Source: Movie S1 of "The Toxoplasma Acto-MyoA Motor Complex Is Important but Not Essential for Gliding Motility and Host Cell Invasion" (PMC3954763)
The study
The authors delete genes for parts of the parasite's actin-myosin machinery, including the motor myosin A (MyoA), from Toxoplasma gondii tachyzoites, and test what each deletion does to motility, host cell entry and exit.

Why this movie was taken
It is the control recording for the live gliding assay, made for comparison with parasites lacking MyoA. The strain is RH Δhxgprt, which has the motor machinery intact. Extracellular parasites were washed, placed in warm HBSS on a glass-bottom dish coated with fetal calf serum, and filmed after settling, at 37 °C with a 20× objective. There are no host cells in this assay. The image is a single greyscale panel and no fluorescent marker is mentioned for it. One frame was taken per second; the printed clock (minutes:seconds) runs from 00:00 to 02:21. Scale bar 10 µm.

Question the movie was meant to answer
What do control parasites do on the coated surface over this time: do they move, and if so along what path, how fast and how steadily?

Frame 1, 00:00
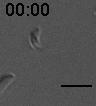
Toxoplasma tachyzoites move without cilia, flagella or crawling protrusions; they glide. From other work, micronemes at the apical end secrete transmembrane adhesins such as MIC2, which grip the substrate. Beneath the plasma membrane, MyoA, anchored by its light chain and GAP proteins to the inner membrane complex, is thought to drive short actin filaments rearward. Because the adhesins are coupled to that actin, the cell advances, and proteases then shed the adhesins so it can let go. Calcium signalling triggers secretion and motor activity, while subpellicular microtubules hold the body in a curved, slightly twisted shape, which biases gliding toward circles and helices. On flat, serum-coated glass, with no host cell to enter, the assay isolates this machinery, and this strain sets the baseline for parasites lacking MyoA.

Here one whole tachyzoite rests on or near the surface, a bent crescent about 7 µm long and 3 µm wide, the normal size and curvature of an intact extracellular parasite. A second, only partly in view, lies about a body length or two away. Contrast comes from refraction alone, so neither adhesin nor motor is visible, and I can't tell which end is apical. One frame cannot show whether either cell is attached firmly or already gliding.

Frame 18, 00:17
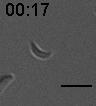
The whole tachyzoite switches from rest to gliding. It stays in place through about 00:08, changes posture by 00:11, lies as a clean crescent by 00:14, and by 00:17 has slid about 4-5 µm along its curved long axis. It gathers speed over that last step, from about 0.5 µm/s to 1.4 and then 2.6 µm/s, within the usual range for *Toxoplasma* gliding. The rear now lies where mid-body was, and the front has swung round toward the concave side, so the leading end is probably apical and an arc has begun. The neighbour stays put, which argues against flow or stage drift.

The posture change is probably a roll or tilt that brings more of the flank against the serum coat, though a focus change could contribute; the 7 µm length I gave earlier may have been foreshortened. Because thrust builds over about 3 s after the cell has settled onto its side, MyoA probably gains productive adhesin contacts one after another rather than being switched on at a stroke. A calcium-driven burst of adhesin secretion could have set this off; none of this is visible here.

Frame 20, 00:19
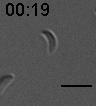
The tachyzoite is now in rapid circular gliding, turning counterclockwise as displayed, the direction reported for circular gliding in this species. In 2 s its axis swings through roughly 140°, split fairly evenly between the two seconds, while the body keeps its crescent shape. The rear ends close to where the front was at 00:17, so the parasite has followed its own curve for about a body length rather than spun in place. Its body centre moves at about 3 µm/s and its ends at about 4 µm/s or more, clearly faster than the earlier step and at or above the usual upper range.

The steady advance fits MyoA passing adhesin-linked actin rearward while old contacts release quickly enough not to hold back the rear. The rigid, curved cortex probably turns that lengthwise thrust into a tight circle. The neighbour remains still, so the motion belongs to this cell; whether it will close the circle is not yet shown.

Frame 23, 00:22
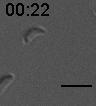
The tachyzoite brakes before it closes its circle. From 00:19 to 00:20 it keeps its earlier pace, with its centre advancing at about 3 µm/s and its axis turning roughly 65° counterclockwise. Over the next second the turn drops to under 30° while the centre still covers about 2.4 µm, and by 00:22 it creeps less than 1 µm with almost no turning. Since 00:17 it has swung through about 240°, roughly two-thirds of a turn.

Turning falls before speed does, so the path opens out a little as the cell slows, yet the crescent keeps its curve. The stiff cortex therefore probably biases the path without fixing it completely, while the motor and adhesion set the pace. Falling calcium could reduce adhesin secretion and MyoA activity, or adhesins that are slow to be shed could hold the body back. Loss of grip is another possibility: the cell's outline is fainter, which might mean a slight tilt or lift, though focus could explain it. Stop-and-go gliding is common in normal *Toxoplasma*, so slowing need not mean a failed motor.

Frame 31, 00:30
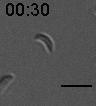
The tachyzoite resumes circular gliding and completes a full turn, moving in bursts separated by brief pauses. It creeps about 1 µm from 00:22 to 00:23, then advances nearly 6 µm and turns roughly 110° by 00:25. After about 2.5 µm more it stalls completely from 00:26 to 00:28, moving no more than a few tenths of a micrometre each second. It then breaks away with the fastest step yet, about 4 µm and nearly 70° in one second, and adds another 3 µm or so by 00:30. It turns about 285° counterclockwise over the interval, or almost one and a half turns since 00:17, around a track about 7 µm across.

The same end leads after each stall and the curve stays tight, so polarity and cortical shape persist while thrust or grip fluctuates. A standstill released straight into top speed makes full shutdown of calcium signalling less likely than adhesins briefly holding the body until they are shed, so that MyoA works against a load that suddenly gives way. A momentary mismatch between force and grip could look alike, and neither can be seen here. The neighbour remains still, so cells on the same coating differ in activity.

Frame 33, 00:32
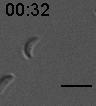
The tachyzoite keeps gliding through this interval with no stall, carrying the burst that began near 00:29 into a second lap. Its centre advances about 3 µm in the first second and 3.5 µm in the next, while its axis turns roughly 110° further counterclockwise, making about one and three-quarter turns since 00:17. The rear now lies close to where the front was at 00:30, so the cell has again followed its own curve for about a body length.

That distance and turn imply a circle about 7 µm across, matching the previous lap. The pauses therefore did not reset the path, which supports body curvature setting the radius while the motor and adhesion set the pace. Probably MyoA-driven thrust and adhesin release are well matched during this burst. The trailing end looks fainter at 00:32; it may be lifting slightly, but focus could explain that, and speed hasn't dropped. The neighbour has not glided.

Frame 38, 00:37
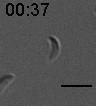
The tachyzoite sustains its longest unbroken glide so far. It has run without a stall since about 00:29 and now passes two and a quarter turns since 00:17. From 00:32 to 00:36 its centre advances a steady 3 µm or so each second, and only in the last second does it ease to about 2 µm. The same end leads throughout, and the axis swings roughly 210° counterclockwise around a track 7-8 µm across.

Such even pace implies that new adhesions form at the front about as fast as old ones release at the rear, leaving MyoA probably working against a near-constant load. The final slowing could be a slight imbalance between the two, like those before earlier pauses, but one second cannot establish that. The trailing end, faint at 00:32, is crisp by 00:33-00:34 with little change in speed, so that faintness probably did not mark lost grip. The neighbour still does not glide.

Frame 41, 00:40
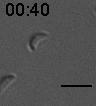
The tachyzoite slows briefly but doesn't stall, then recovers full gliding speed, extending its unbroken run to about 11 s. Its centre advances only about 2 µm by 00:38, continuing the easing seen at 00:37, then about 3.5 µm in each of the next two seconds. The axis swings roughly 140° counterclockwise, faster once speed returns, for a total of more than two and a half turns since 00:17. The same end leads around a track still about 8 µm across.

The machinery can therefore lose part of its pace without letting go or losing its heading. A recovery within about a second would fit adhesins dragging until they are shed, which would unload MyoA and let it speed up again. A quick calcium fluctuation altering motor activity remains possible, and neither is visible here. Turning again rises and falls with speed, as expected if body curvature fixes the path. The neighbour still does not glide.

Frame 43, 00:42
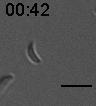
The tachyzoite brakes again, more sharply than it did around 00:37, though it has not clearly stopped. Its centre advances about 3 µm by 00:41 while the axis turns about 45° counterclockwise. In the next second it covers only about 1-1.5 µm and turns some 15°, after allowing for a small shift shared with the neighbour. The same end still leads, bringing the total to nearly three turns since 00:17.

Speed again varies within one run while polarity holds, so the machinery is probably still engaged but delivering less net thrust. Rear adhesins that are slow to be shed could load MyoA, or fewer new contacts at the front could leave its force poorly transmitted; lower calcium could contribute to the latter. A quick rebound would favour transient drag. The crescent looks a little straighter at 00:42 than at a similar heading one lap earlier, perhaps a slight roll of the body, but its outline remains distinct, giving no clear sign of detachment. The neighbour does not glide.

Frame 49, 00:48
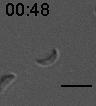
The tachyzoite stalls, ending its long run at about 13 s, then restarts in stages. From 00:43 to 00:45 it hardly moves. Its front then curls about 1 µm toward the concave side by 00:46, and the cell creeps another 1 µm or so by 00:47. In the last second its centre advances about 4 µm and its axis turns nearly 70° counterclockwise, with the same end leading, bringing the total to nearly three and a quarter turns since 00:17.

The slowing at 00:42 thus led into a true pause, without the quick rebound that would have favoured brief drag. Stubborn rear adhesins or a short lapse in calcium-driven secretion and motor activity both remain possible. The front-led restart suggests that new contacts there begin transmitting MyoA force before the rear fully releases, though neither is visible. The crescent bends more tightly as motion resumes, so body posture may shift with thrust rather than being wholly rigid. The neighbour still does not glide.

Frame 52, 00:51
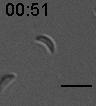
The tachyzoite glides on without another stall after its restart, but at a more moderate pace than in its earlier bursts. Its centre advances about 2 µm by 00:49, a little under 2 µm in the next second and about 2 µm in the last, while the axis swings about 110° counterclockwise, making about three and a half turns since 00:17. Its rear now lies near where its front was at 00:48, so it took 3 s to follow its own curve for close to a body length that earlier took 2 s.

Front and rear now advance together, so the front-led bending was confined to the restart, and the body settles back into a smooth crescent. The track remains about 6-7 µm across despite the lower speed, again suggesting that shape sets the path. MyoA probably still transmits force throughout, against more adhesive drag or through fewer productive contacts; motion alone cannot separate these. The neighbour does not glide.

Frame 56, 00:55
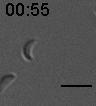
The tachyzoite keeps gliding without a stall, but it has settled into a slower, uneven pace rather than returning to its earlier bursts. Its centre advances about 2.5 µm by 00:52, only about 1.7 µm in each of the next two seconds, then about 2 µm by 00:55. The axis turns roughly 110-115° counterclockwise, bringing the total to just over three and three-quarter turns since 00:17. The rear now lies near where the front was at 00:51, so following its own curve for a body length took 4 s. The track is still 7-8 µm across, with the same end leading.

A single stubborn contact should soon be shed and let the cell rebound, so 7 s of moderate speed more likely reflects fewer productive adhesin-actin links or more general drag, perhaps with lower calcium. The trailing tip looks fainter, but similar faintness earlier didn't mark lost grip. The neighbour does not glide.

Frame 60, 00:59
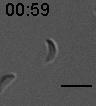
The tachyzoite regains its earlier gliding speed without stopping first, so the slow spell was a reversible dip rather than the motor running down. Its centre advances about 2.3-2.4 µm in each of the first two seconds, then about 3.3 µm and about 3.7 µm in the last two. The axis swings roughly 195° counterclockwise with the same end leading, passing four turns and reaching about four and a third since 00:17 on a track still 7-8 µm across.

Speed builds over several seconds rather than jumping, which fits a gradual gain in productive adhesin-actin links for MyoA to pull on, perhaps with rising calcium, better than release of one stubborn contact. Drag falling as several contacts are shed could look the same. The front seems to hook toward the concave side at 00:58, but it showed the same hook on reaching this heading at 00:18, 00:35 and 00:48, so one-sided contrast probably sharpens it and it need not be active bending. The neighbour does not glide.

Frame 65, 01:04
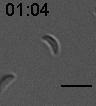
The tachyzoite brakes abruptly from one of its fastest glides to a slow creep. After about 3.5 µm/s at 00:59, its centre advances only a little over 1 µm and its axis turns some 20° counterclockwise by 01:00. It then inches forward at no more than about 0.5 µm/s, turning a few degrees each second, so the whole interval adds about 40° and brings the total to nearly four and a half turns.

This creep along the same curve, with the same end in the lead, suggests that some MyoA force still reaches the substrate, and the crisp outline at 01:04 gives no sign of detachment. The front gains less than 1 µm after 01:00 while the rear edges up a little more, so a rear held by unshed adhesins is not the obvious explanation. Too few new productive contacts at the front, perhaps from a drop in calcium-driven secretion, would fit better, though the faint rear tip at first makes the comparison tentative. The neighbour does not glide.

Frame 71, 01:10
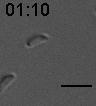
The tachyzoite escapes its creep in one brief lunge but doesn't sustain it, so the machinery can still give near-full thrust while rarely doing so now. It inches forward until 01:06, advances about 1 µm by 01:07, then glides nearly 3 µm in the next second before falling back to roughly 0.6 µm/s through 01:10. The axis turns about 75° counterclockwise, with the same end leading, to about four and two-thirds turns since 00:17.

A single lunge between slow phases looks like stick-slip: MyoA may pull against contacts that hold until shed, with new ones soon gripping again. That makes adhesive drag more plausible than I allowed at 01:04, although front and rear advance together, so the hold need not be at the rear. A short pulse of calcium-driven secretion would also fit. From 01:08 the crescent also flattens, and by 01:10 it shows less than half the curve it had at this same heading at 00:21 and 00:53. Contrast that depends on heading cannot explain that difference, so the body is probably rolling about its long axis and turning its curve out of the plane of the glass. The neighbour does not glide.

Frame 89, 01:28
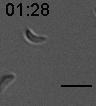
The tachyzoite leaves its circular track by rolling over almost in place, then stops gliding. The flattening begun by 01:08 goes further at 01:11, when the body lies almost straight; by 01:12 its concave side has come to face the opposite way, and by 01:13 it has settled in that new posture. Both ends can be followed: the former leading end holds until 01:11 and then sweeps about 4 µm in 2 s, while the former rear shifts only about 1 µm and the body centre 1.5-2 µm. Loss of the curve followed by its return on the other side is what a roll about the long axis would produce, and circling could not reverse it so near the spot.

The rear was probably still held by unshed adhesins while MyoA-generated torque, or release of the front, let the front swing. In helical gliding, known from other work, tachyzoites roll 180° about their curved axis, lift the apical end and flip (PMC3906025), so this may be an incomplete relative of that step. From 01:13 to 01:28 neither end advances measurably, the longest rest since gliding began. Lower calcium-driven secretion and motor activity, or firm adhesion in the new posture, could explain it; this strain has MyoA, so stillness alone cannot indicate a missing motor. The neighbour does not glide.

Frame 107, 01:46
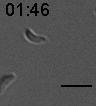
The tachyzoite stays parked, stretching its rest since 01:13 to about 33 s, far longer than the 2-3 s stalls between its gliding bursts. Neither end advances along the curve and the crescent keeps its new orientation. A loose cell this small should visibly jitter or drift over 18 s, yet its centre stays within about 0.1 µm, so it is probably still held to the serum coat: adhesion persists without net thrust.

A contact waiting to be shed explains brief stalls better than one this long. A sustained drop in calcium-driven secretion and MyoA activity now seems more likely, although grip spread along the flank after the flip could also resist the motor. The narrow former rear changes its outline slightly from about 01:31, but by less than 0.2 µm, and it returns by 01:42. That is below what this image can resolve, so I would not call it flexing, and it does not lead to gliding. The neighbour doesn't glide.

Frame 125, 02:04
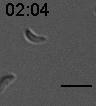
The tachyzoite remains parked, now at rest for about 51 s since 01:13. Its ends hold their places, its centre stays within about 0.1 µm and the crescent keeps its curve, so it is probably still held to the serum coat with no net thrust. The body no longer inches forward as it did during the slow creep before 01:07, which suggests that the motor's output, and not just its pace, has fallen away in this posture.

A lasting drop in calcium-driven secretion and motor activity would give this picture, and so would contacts along the newly lowered flank that hold too firmly to be pulled. From other work, the side that touches the surface helps decide the kind of glide: contact on one side begins circular gliding and contact on the other begins helical gliding (PMC11631758). The parasite may therefore be lying on a side from which it would need a different start, but that is a guess. The neighbour doesn't glide, and a fragment of what is probably a third cell at the edge of the field also stays put.

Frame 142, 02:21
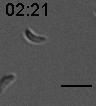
The tachyzoite stays parked to the end, about 68 s at rest since 01:13. Neither end advances and the crescent keeps its curve, so it is probably still held to the serum coat without net thrust. A lasting drop in calcium-driven secretion and MyoA activity, or firm grip along the flank, would still explain this. The original neighbour never glides, and the fragment at the edge of the field, probably part of a third cell, keeps its place as well, though too little of it is visible to judge its state.

Control motility here is thus episodic: one parasite made about four and two-thirds counterclockwise turns on a track 7-8 µm across, reaching about 3.5-4 µm/s between pauses, then flipped and rested. It covered about 100 µm in 53 s without ever reversing its leading end, so polarity was far steadier than speed. An intact motor permits fast gliding without making it continuous, so a still cell alone cannot reveal MyoA loss.

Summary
A *Toxoplasma* tachyzoite glides, from other work, when MyoA drives actin-coupled adhesins rearward, and the shedding of adhesins frees the rear. The motor and adhesins are not visible here; their roles are inferred from motion. One whole parasite changes posture by 00:11 and builds up to gliding by 00:17. It then circles counterclockwise on a track 7-8 µm across, slowing to a creep at 00:22 and stalling at 00:26-00:28 and 00:43-00:45. It runs without a stall from about 00:29 to 00:42, recovers speed by 00:59, then creeps apart from one lunge near 01:08. Its leading end persists throughout and its curve nearly so until 01:08, so cortical shape probably biases the path while motor output and adhesion set the pace. From 01:08 the crescent flattens, by 01:12 it has rolled over, and from 01:13 to 02:21 it stays parked. One neighbour never glides. A fragment of what is probably a third cell stays at the edge of the field throughout.

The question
The movie answers it clearly for one parasite and only partly for the strain. The parasite moves in tight counterclockwise circles, the direction known for circular gliding in this species (PMC3906025), making about four and two-thirds turns from 00:17 to 01:10. That is roughly 100 µm in 53 s, averaging near 2 µm/s and peaking around 3.5-4 µm/s. Its pace is unsteady, and it rests at the start and from 01:13 to 02:21. One gliding cell, one non-gliding neighbour and an edge fragment cannot give the fraction that glide, or show the effect of losing MyoA.

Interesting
1. The parasite's stop coincides with a flip. The crescent flattens over about 3 s, then its concave side reverses between 01:11 and 01:13 while the former rear shifts only about 1 µm and the front sweeps about 4 µm. In helical gliding tachyzoites roll about their long axis (PMC3906025), and circular and helical gliding are reported to start from contact on opposite sides (PMC11631758), so this could be a failed change of mode. The flip is fairly sure; its cause is not. Fast imaging with an apical marker, across many cells, would test whether flips precede rests.

2. The parasite circles over nearly the same ground, its loop centre wandering by no more than about 3 µm over more than four laps. It may therefore cross its own shed adhesins, which could alter grip and cause pauses. The overlap is fairly sure; an effect on speed is a guess. Trail staining after live tracking, or fresh coating supplied by flow, could test it.

3. Speed varies severalfold while the leading end persists. One stall, at 00:26-00:28, breaks straight into about 4 µm/s, which looks like the release of a load, whereas the recovery around 00:55-00:59 builds over seconds. Motor activity, calcium or adhesion could fluctuate; I can't rank them firmly. A calcium reporter combined with traction-force imaging, with and without adhesin-shedding mutants, could separate them.

